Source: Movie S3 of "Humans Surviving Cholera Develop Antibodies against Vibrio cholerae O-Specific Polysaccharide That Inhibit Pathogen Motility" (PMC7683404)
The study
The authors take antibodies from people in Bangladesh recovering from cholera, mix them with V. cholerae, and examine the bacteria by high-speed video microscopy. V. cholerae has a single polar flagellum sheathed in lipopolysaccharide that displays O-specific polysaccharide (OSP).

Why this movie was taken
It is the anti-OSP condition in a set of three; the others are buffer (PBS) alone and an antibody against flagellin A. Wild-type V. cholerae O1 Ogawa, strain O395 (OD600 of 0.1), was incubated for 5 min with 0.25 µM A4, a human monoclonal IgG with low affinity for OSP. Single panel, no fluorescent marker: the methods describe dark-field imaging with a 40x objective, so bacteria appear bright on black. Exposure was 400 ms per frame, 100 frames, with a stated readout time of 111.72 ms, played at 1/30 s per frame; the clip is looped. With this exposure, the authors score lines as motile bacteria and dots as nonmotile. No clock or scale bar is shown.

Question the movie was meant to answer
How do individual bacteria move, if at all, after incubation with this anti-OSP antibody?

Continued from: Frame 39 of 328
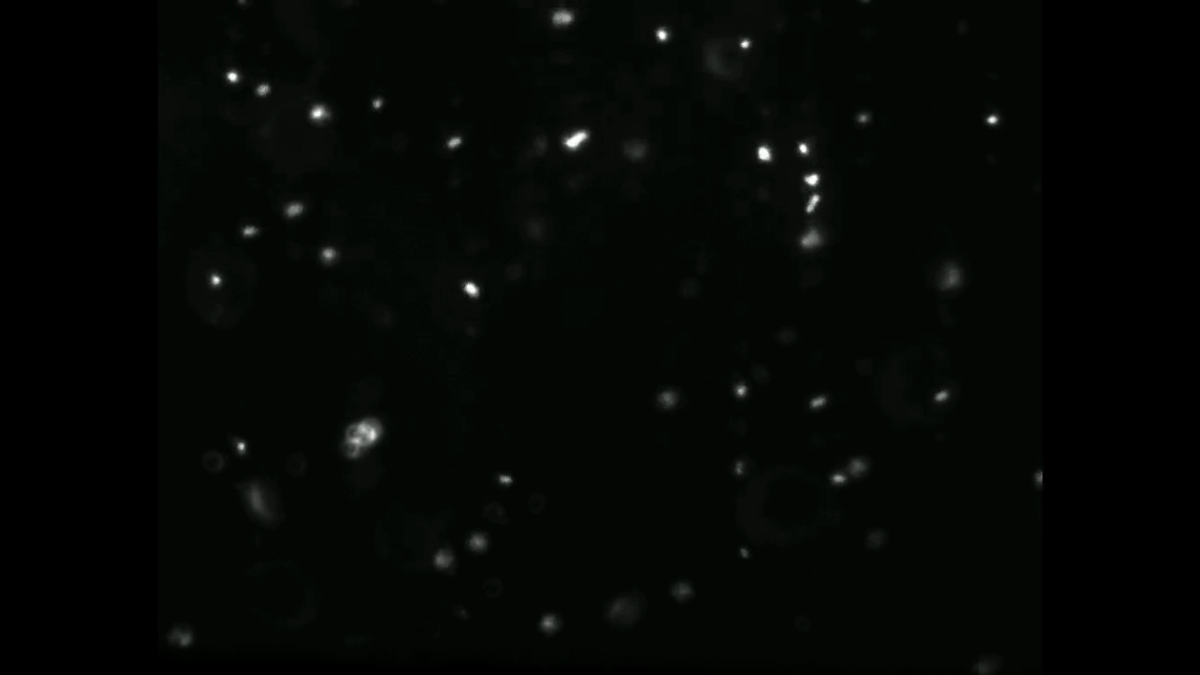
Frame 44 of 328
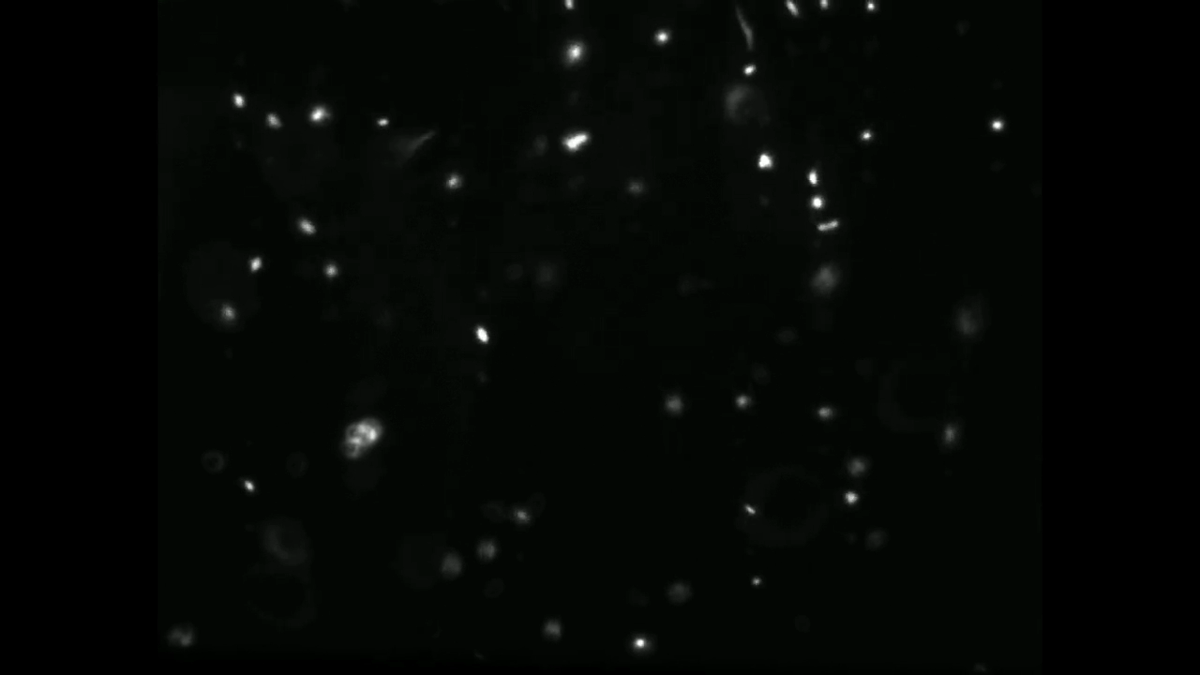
Flagellar propulsion reappears in at least one A4-treated cell, so the previous lack of sharp tracks did not mean swimming had ended. Beside a small drifter, a swimmer leaves a track in three successive exposures: a faint fan narrowing to a thin line, a short arc, then another fan and line at a new angle. Each spans only a few cell lengths and the cell stays near the same drifter, so it is turning or reversing, or moving partly through depth. Repeated reversal would be normal flagellar behaviour; a sheath intermittently restrained by crosslinked OSP could look similar. A curved track at the upstream edge is probably a second swimmer.

Most cells still drift. The two-lobed rod swings back crosswise within about 1 s, appearing shorter just after the turn, as if tipping through depth, and then changes little. Brownian rotation or shear near the glass could do this, and its halves stay joined. Its blurred companion falls further away, again arguing against a tight antibody link. The upstream cell keeps closing on the bright neighbour without visible joining.

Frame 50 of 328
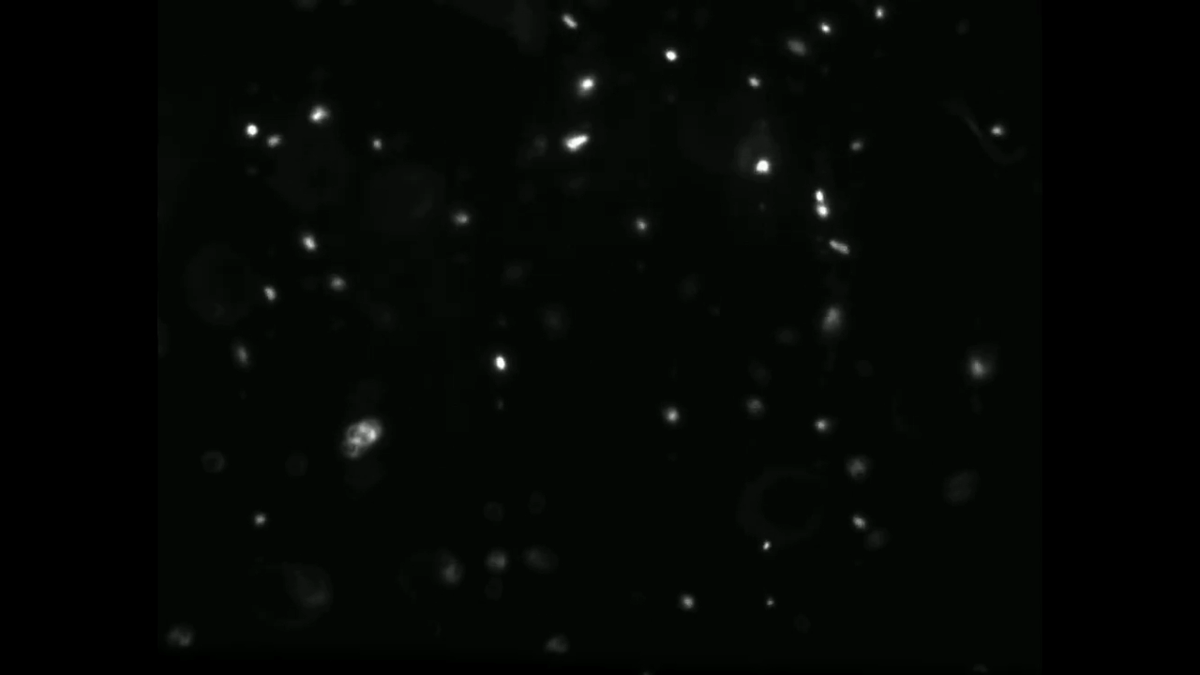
Passive drift still dominates for about 3 s, while A4 leaves at least two flagella able to drive swimming. At the upstream edge, the suspected swimmer draws a second, straighter track in the next exposure and then disappears. In the last exposure, a faint hooked track several cell lengths long curls past a nearly stationary bacterium. Its short visit suggests a swimmer crossing the shallow focal depth.

The fan-drawing swimmer stops leaving tracks after the first exposure. A large, faint disc occupies its place and shifts only slowly. If it is the same cell, it moved out of focus, so changing depth explains its earlier fans better than repeated sheath arrest, though it may also have stopped swimming.

The upstream cell now almost touches the bright neighbour, bringing their OSP surfaces within possible reach of antibody bridging, but their unequal drift explains the approach and joining is not shown. The two-lobed rod tilts slightly with its halves together, while its former companion keeps separating.

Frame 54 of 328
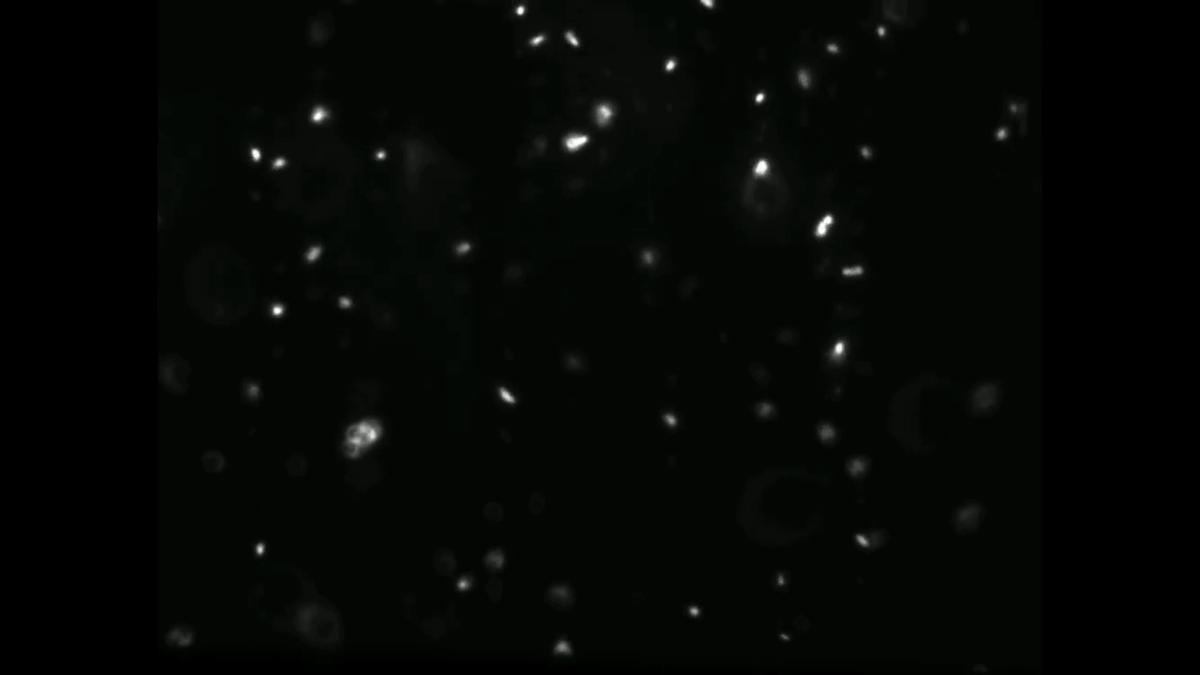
A possible A4-linked pair now forms while passive drift still dominates: over about 2.6 s the upstream cell closes on the bright neighbour, then their spacing stays nearly constant for the last three exposures as they travel and turn together. OSP crosslinking would produce this, and so would two cells rolling past each other in shear, so continued joint travel is the test. The two-lobed rod's halves also stay together as it turns crosswise, while its former companion sharpens into focus and still pulls ahead.

Swimming persists in a few cells. Beside a small drifter, a large, faint disc shrinks to a blur, sharpens into a short streak and then blurs again, all within a few exposures, probably a swimmer crossing the focal plane. If this is the earlier fan-drawing cell, it had not stopped. Near the field edge where the hooked track appeared, a long, faint track is followed by a short, bent mark, suggesting a swimmer that turned or slowed.

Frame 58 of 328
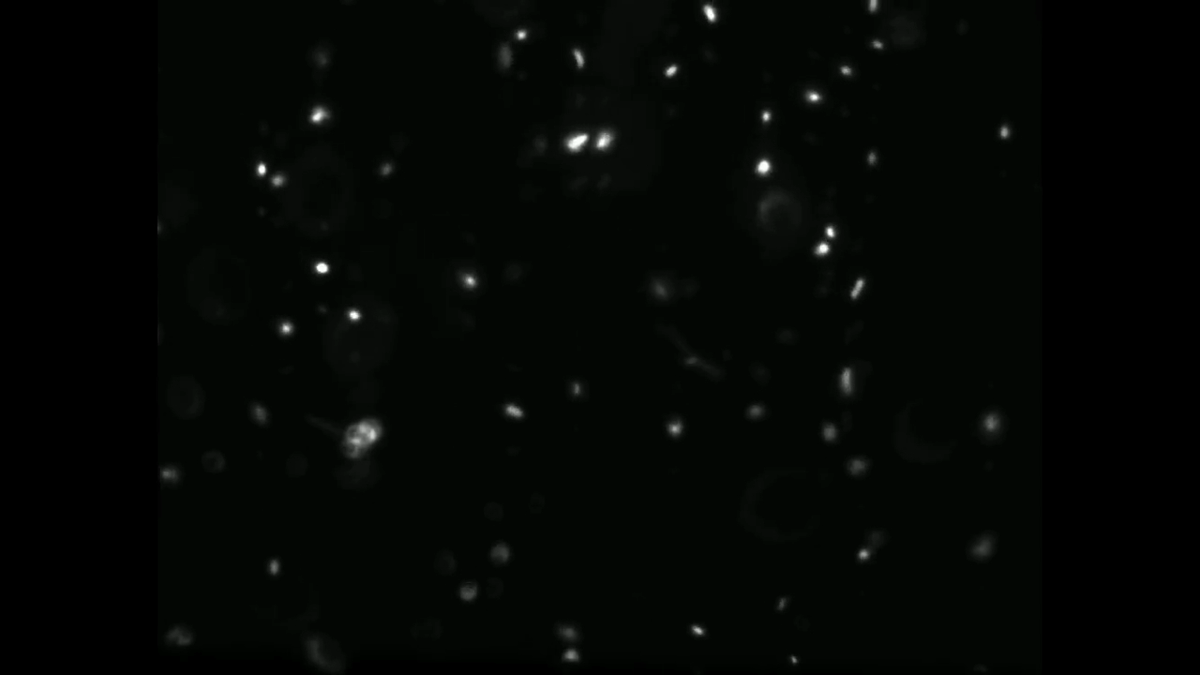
At least three flagella still drive A4-treated cells through the drifting population. A long track first enters from the field edge, then two exposures later a swimmer, perhaps the same one, draws a track of about seven cell lengths past a blurred drifter and bends near its end. In the next exposure its track apparently continues from there, is shorter, and has a kink with a bright spot, as if the cell lingered while turning. A reversal and flick could do this, as could brief restraint of the sheath. Another swimmer leaves a straight track near the aggregate, then a short streak beside it; the aggregate stays put. The large, faint disc, probably the swimmer crossing focus earlier, travels toward the aggregate much farther than neighbouring drifters, so it is probably still swimming while out of focus.

The possible A4-linked pair weakens: a gap opens and widens over about 2 s as the leading cell drifts faster, although tilt could exaggerate it. The two-lobed rod turns nearly in line with the drift, its halves together. Another drifter comes alongside a fixed bright cell, with no sign yet of linkage.

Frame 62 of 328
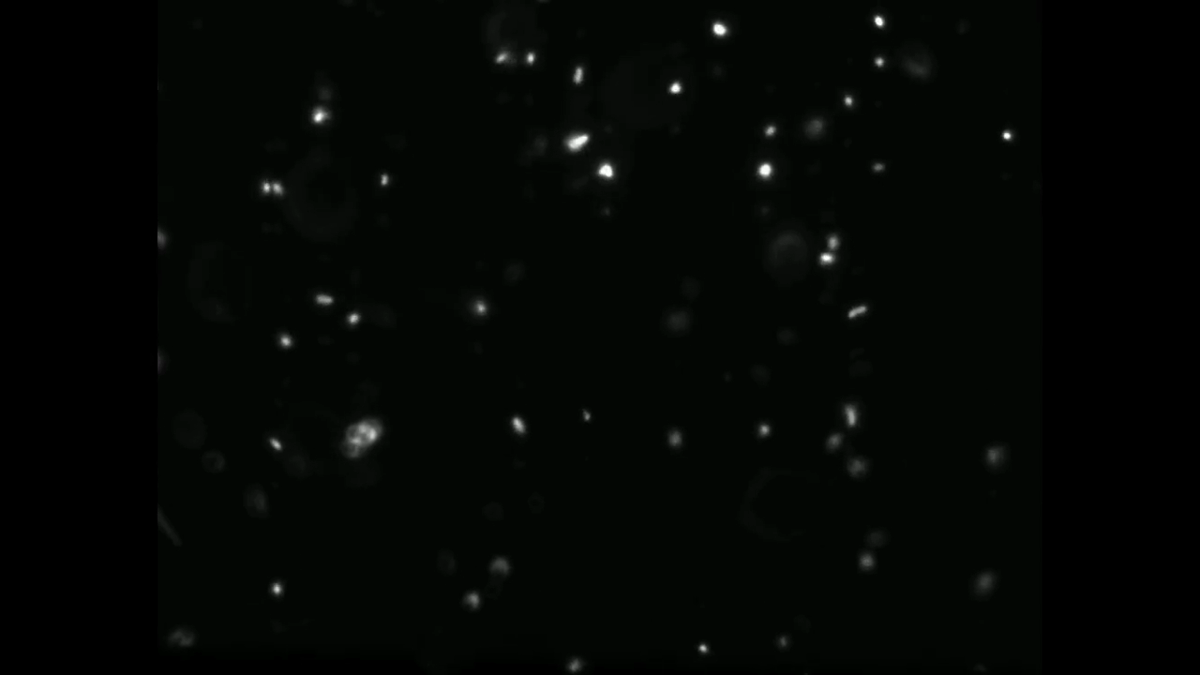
A few A4-treated cells keep swimming for about 2.6 s while flow carries most of the others. The large, faint disc, still outrunning the drifters, reaches the upstream side of the aggregate and then can no longer be followed, which supports my reading that it was a swimmer out of focus. Near the same aggregate, a separate curved track is followed by a nearly straight one reaching its edge, then a track appears at the field edge. Whether one swimmer or several, no cell visibly becomes trapped by the aggregate. The kinked track below the blurred drifter does not recur.

Upstream, a compact cell draws a short streak, then a longer one, before a dot appears nearby. Weak propulsion followed by a pause would fit, as would a rod lying flat and then tilting.

The possible A4-linked pair widens, then narrows again as both cells turn, so tilt probably explains part of the earlier gap and linkage remains undecided. A different faint disc nears it at about the pace of the faster drifters, so it need not be swimming. The drifter beside the fixed bright cell slides past, evidently not held. The two-lobed rod turns crosswise intact.

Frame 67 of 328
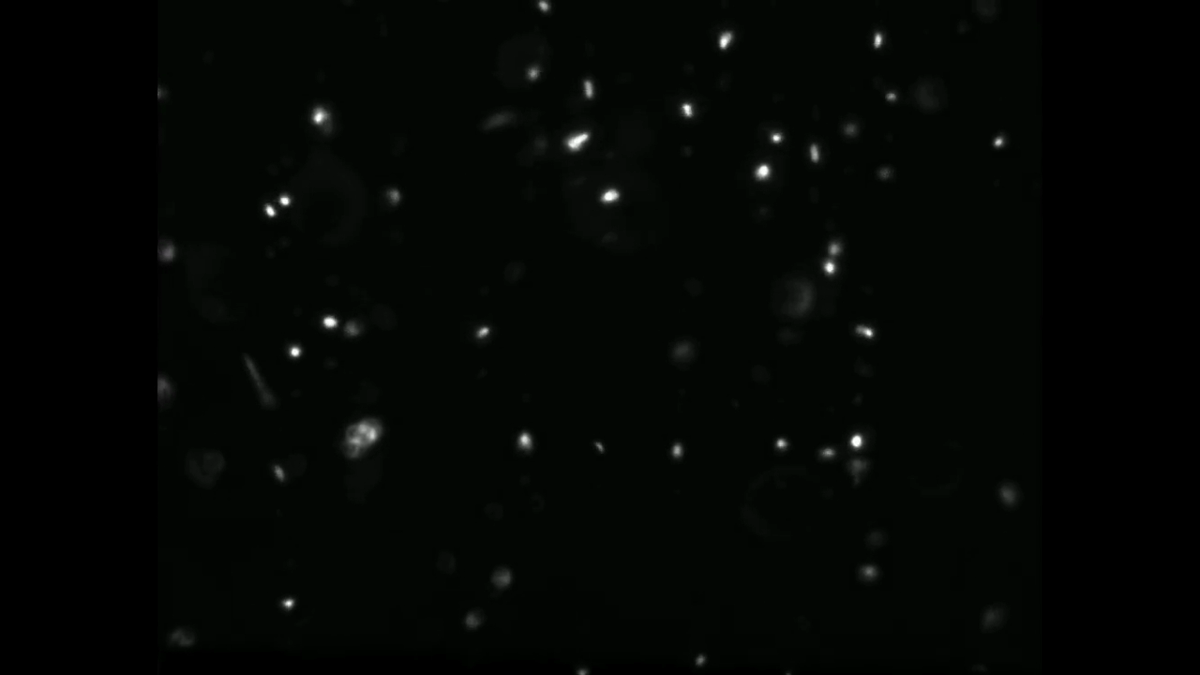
At least two flagella still drive swimming during this roughly 2.6 s: in a single exposure, a swimmer at the field edge and another below the aggregate each leave a track, so more than one swimmer is present there. The edge swimmer holds nearly one heading for three exposures, as a freely turning flagellum would. Beside the aggregate, a blur becomes a short streak, a smudge, then a longer track against the drift. One cell could be entering focus and speeding up, or different swimmers could be crossing.

Passive transport carries most cells. A large, faint disc outruns the nearby possible A4-linked pair several-fold, consistent with faster flow farther from the glass. The pair's gap narrows a little, then widens again while its upstream cell blurs, so the two cells are not rigidly joined; loose linkage or equal slow drift near the surface would both fit. The drifter beside the fixed bright cell is now well clear, confirming that it was not held. The two-lobed rod keeps turning, its halves together. Another rod turns compact as it nears a stationary cell, without demonstrated joining.

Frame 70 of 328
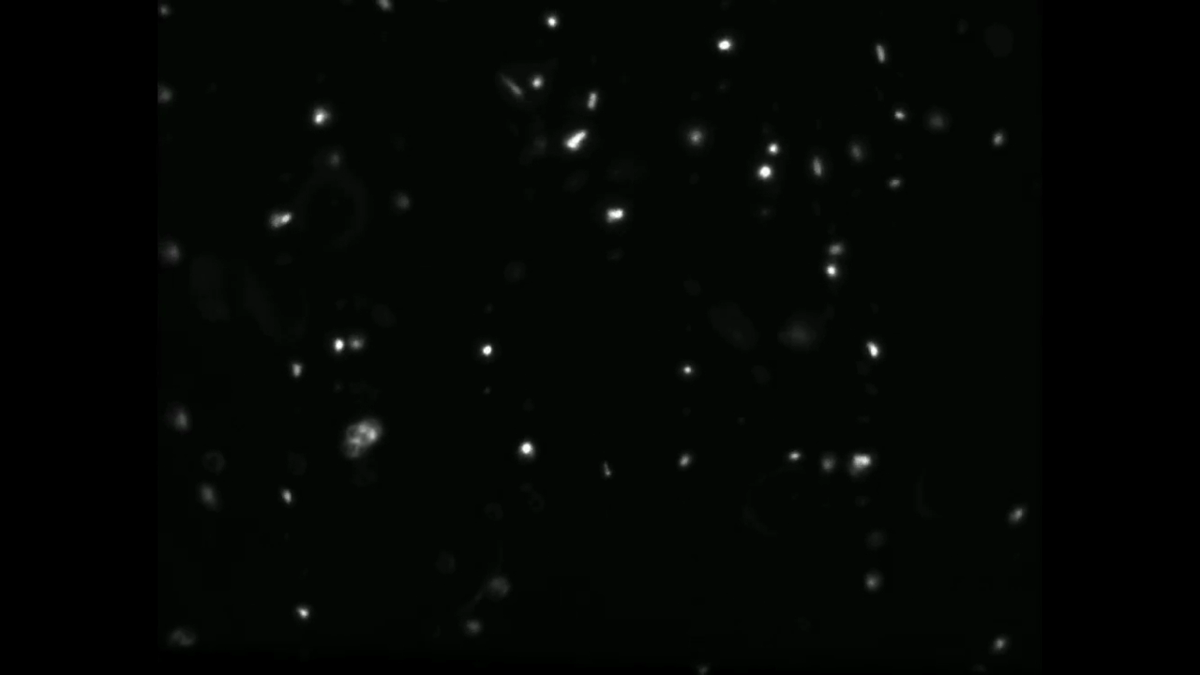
At least two flagella still work over this roughly 2 s while flow carries most A4-treated cells. Near a small drifter toward the upstream edge, one swimmer goes from a blurred smear to a long, curved track, then leaves two much shorter streaks at a new angle in nearly the same place. It probably turned and then slowed, or headed through depth. A reversal or brief sheath restraint could look alike. The swimmer above the aggregate shortens its track, then gives way to a broad, faint smear, probably by leaving focus. A large, faint shape moves obliquely to the drift, much farther than its neighbours, and is stretched along its path, so it is probably a third, defocused swimmer.

The possible A4-linked pair separates slightly as its leading cell creeps ahead, which does not favour rigid linkage. Two separate spots elsewhere become one two-lobed body, and a drifter merges with a blurred cell; tilt or overlap explains both without A4 bridging. The two-lobed rod turns toward the drift, still intact.

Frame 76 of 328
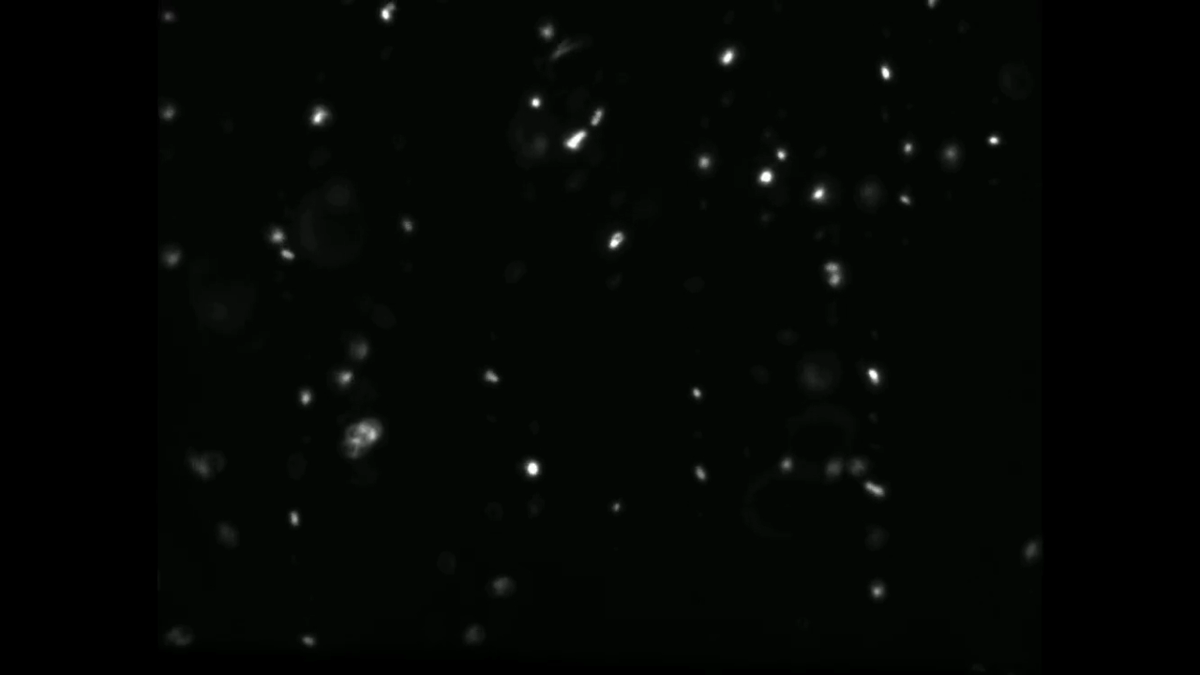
Flow brings A4-treated cells close and then separates them over about 3 s, with one possible exception. The drifter that had merged with a blurred cell emerges as a separate rod downstream, and a two-lobed body near the upstream side of the aggregate resolves into two spots, so overlap probably explains both. Two neighbours above the aggregate also draw apart as one outruns the other. The possible A4-linked pair, however, closes its gap again and becomes a two-lobed body about 12 s after its cells first came together. A loose A4 bridge would keep returning them to contact, but two slow cells at almost the same height in the flow could also stay together, and overlap in depth would look the same.

Flagellar propulsion continues in a few cells. The swimmer by the small upstream drifters draws a long curved track, a short blurred mark and then a forked streak, remaining in that neighbourhood. This again fits turning or reversal, without excluding brief sheath restraint. Another swimmer leaves a single faint track between the aggregate and the field centre. One faint disc sharpens slightly, then spreads as it outruns its neighbour, so it is changing depth, by swimming or in faster flow.

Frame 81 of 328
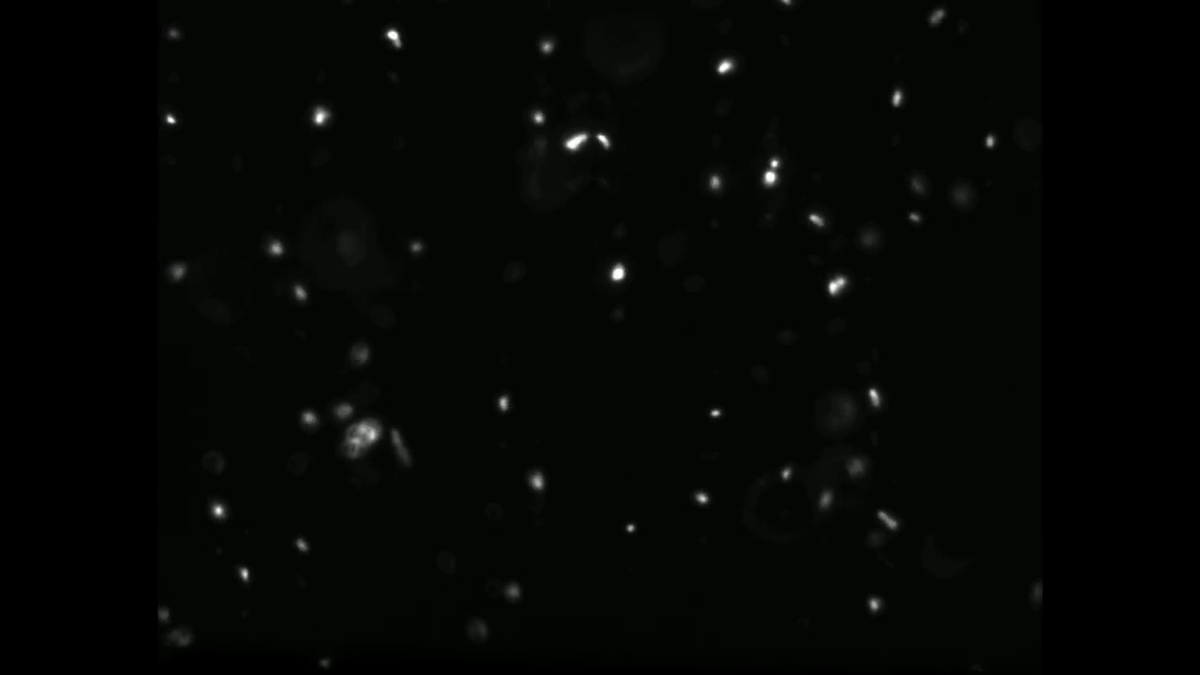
At least two flagella still drive swimming over about 3 s, and one swimmer may now be lingering at the aggregate while flow carries most A4-treated cells. A curved track reaches the aggregate from a blurred cell upstream, then tracks lie against its downstream side in three successive exposures, progressively shorter. Probably one cell slows, reverses over a short path or tilts through depth; swimming along the obstacle or A4 bridging could hold it there. This loosens my statement that no cell was trapped. A hooked track elsewhere, then a faint streak, suggests a second swimmer.

The swimmer by the small upstream drifters becomes a blur, then a widening disc, so leaving focus probably explains its fading better than sheath arrest.

A drifting rod pivots past a fixed bright cell, keeping pace with other drifters, so nothing visibly holds it. The possible A4-linked pair now turns as one two-lobed body with its halves touching, which strengthens the case that it is joined, though overlap is not excluded. Elsewhere a small cell closes on a slower bright neighbour, for which flow suffices.

